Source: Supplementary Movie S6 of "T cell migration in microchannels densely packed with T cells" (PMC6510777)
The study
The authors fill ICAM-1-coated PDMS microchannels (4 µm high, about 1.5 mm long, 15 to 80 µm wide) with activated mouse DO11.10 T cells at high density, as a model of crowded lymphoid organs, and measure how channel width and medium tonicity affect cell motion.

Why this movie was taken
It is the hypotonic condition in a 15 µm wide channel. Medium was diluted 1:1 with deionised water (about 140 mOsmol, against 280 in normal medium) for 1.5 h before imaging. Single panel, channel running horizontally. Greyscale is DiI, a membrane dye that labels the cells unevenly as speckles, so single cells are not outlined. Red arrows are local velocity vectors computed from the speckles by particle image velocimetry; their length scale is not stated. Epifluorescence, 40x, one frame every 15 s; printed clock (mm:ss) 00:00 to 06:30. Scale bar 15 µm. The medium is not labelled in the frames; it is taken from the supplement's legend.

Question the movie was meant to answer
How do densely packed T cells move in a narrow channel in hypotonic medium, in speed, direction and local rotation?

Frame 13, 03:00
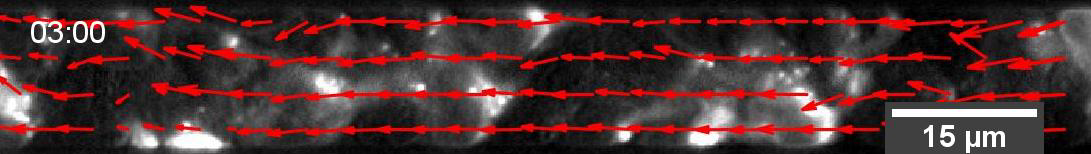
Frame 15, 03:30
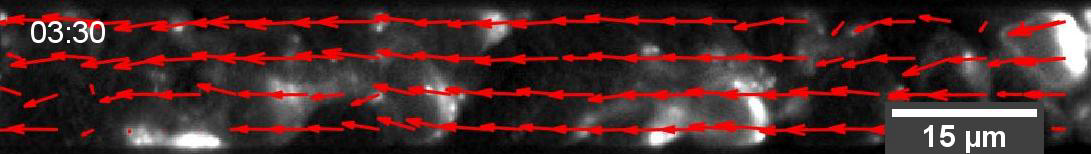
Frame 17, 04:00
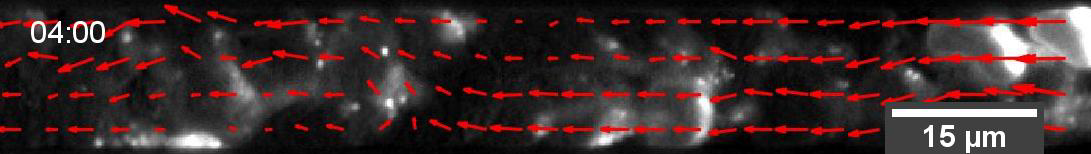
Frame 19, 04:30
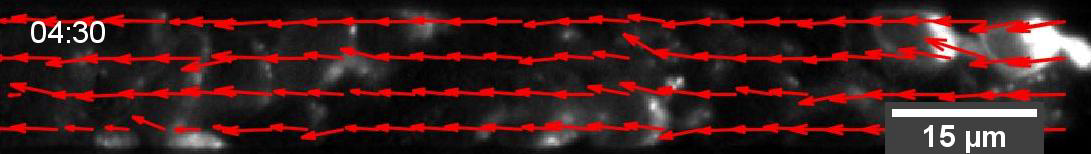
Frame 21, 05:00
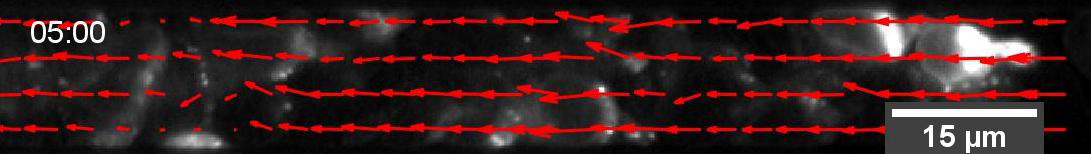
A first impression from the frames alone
One cell appears to shorten, re-extend and shorten again, about two minutes apart. The notes treat the shortening at 03:30 and the rear retraction at 05:30-06:00 as separate events, but the same curved rear and leading spot can be followed between them. Seen, estimated by eye against the scale bar: rear-to-spot distance falls from about 13 µm (03:00) to about 9 µm (03:45), recovers to about 11 µm (04:30-05:00), then falls to about 6.5-7 µm by 06:00 and stays short. The rear moves fastest in both shortening phases (roughly 13-15 µm/min) and slower between them (roughly 8-11). Established: T cells often crawl by cycles of front extension and myosin-driven rear contraction lasting a couple of minutes. Inference: this cell keeps such a cycle while wedged in a column after hypotonic dilution, and passive carriage in a steady stream would not readily give alternating strain. Two cycles in one cell are too few to call periodic, and rear and spot could belong to two cells.

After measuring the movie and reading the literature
Two bright marks, probably two neighbouring cells
The distance between two bright marks in a crowded channel really does shrink, partly recover and shrink again, but the marks probably belong to two neighbouring T cells, and a pair of clearly separate cells in the same movie shows a larger reversal, so this is no evidence for a contraction cycle in one cell.

T cells crawl with a broad front and a compact rear where membrane dye gathers. In this packed, diluted-medium channel the first reader followed a curved bright rear and a wall spot ahead of it, took them for two ends of one cell, and read their changing distance as two rounds of contraction.

The test this claim most needs, a cell boundary between the marks, could not be settled. A dark valley appears in 10 of 12 frames near the wall and 6 of 12 further in, but the same score is reached inside a single outlined cell in 9 of 9 frames. Raw images without arrows, or a myosin reporter, are not available.

The distance changes are real. In this one pair the separation falls from 13.3 to 9.6 µm (frames 12-16), recovers to 11.3 µm (frame 21) and falls to 5.9 µm (frame 26), with about 0.1-0.4 µm error. The recovery is only 1.7 µm on a net fall of 7.4 µm. The late short state is partly geometry: the rear climbs about 4 µm across the channel, and straight-line distance is about 9 µm in frames 25-27.

Two cells remain the better reading, about 70%. Outlined cells carry one dominant bright mass each by eye, 5 of 5 in one frame of the hypertonic movie and 2 of 2 in this movie. In frames 25-27 a round body seems to lie above a separate oblique band, though profiles did not confirm it.

The most useful control does not depend on that. One pair of separately outlined cells in the same stream has a rear-to-rear spacing of 10.2, 7.5 and 11.0 µm within two minutes, an excursion of 2.7 µm. Neighbours can thus give a larger reversal than the one offered as evidence for a cycle. It is one pair: automated pairs reached 1.5 µm in only 2 of 11 here and 0 of 6 in the hypertonic movie.

Two sparsely labelled hypotonic cells varied by 2.3-2.7 µm in length over three minutes, and the paper reports rounder, less fluctuating hypotonic cells. Still, one elongated cell could span 13 µm, so about 25% stays with one cell.

Whether the trailing cell itself shortens on contact, and whether the stream carries cells passively, is untested. Elongation-contraction cycles in leukocytes are already described, so even the original reading would be ordinary. I score it low.

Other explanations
1. One cell shortening, re-extending and shortening: about 25%. For: bump above error; rear fast in both shortenings; one-cell length is possible. Against: one dominant bright mass per outlined cell; signature reproduced by 1 of 1 separate pair; late phase includes lateral displacement; 2 of 2 hypotonic single cells vary only 2.3-2.7 µm in length over 3 min (sampled every 15 s, other channel width).
2. Two cells, with the trailing cell also deforming: compatible with the main reading, perhaps a third. Wall-row valley-to-rear length is 9.0, 8.9, 7.9, 7.3, 6.2, 7.1, 8.5, 7.3 µm (frames 12-19), but the front edge jumps and the valley is non-specific.
3. Tracking or display artefact in the distance itself: about 3%; all definitions agree.
4. Passive differential carriage: cannot be excluded and needs no cycle. Tracked marks here move at about 10 µm/min, above every hypotonic 15 µm channel plotted in Fig 6A (that plot is a PIV time average, a different measure); Methods report no bulk convection.

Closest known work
Nearest opened: PMC4865483, a review stating that actomyosin drives elongation-contraction cycles in migrating leukocytes. Same process as the first reader inferred; it is not about packed hypotonic microchannels.
PMC6510777 (source, opened): same cells; shape fluctuation summarised per cell, no cycle or spacing.
PMC9395190 (opened): contraction-extension cycles of about 5-11 min in fibroblasts in 3D matrix; other cell type and slower.
PMC5647329 (title and abstract only): intermittent ROCK-dependent T cell migration in lung.
Left as new: nothing established. Only an unproven description of varying rear-to-rear spacing in a T cell column, for which the searches found no paper.

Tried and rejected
Valley test for a cell boundary: rejected after its negative control also scored low in 9 of 9 frames and the two-cell control passed only 3 of 9 in upper rows. My first draft leaned on this valley and gave two cells 85%; lowered to 70%.
Automated pair base rate: S6 2 of 11 pairs (18%) had an excursion of 1.5 µm or more, both involving features of the bright right-hand pair and its tail; S8 0 of 6; S1 none. So a reversal this large is not common among automatically tracked pairs, which counts somewhat against calling it routine; these tracks are mostly 8-11 frames, shorter than the 16 here.
Oblique profiles in frames 24-27 inconclusive. Peak finding on the bright pair failed on saturated bands, replaced by seeded centroids agreeing within 0.4 µm.

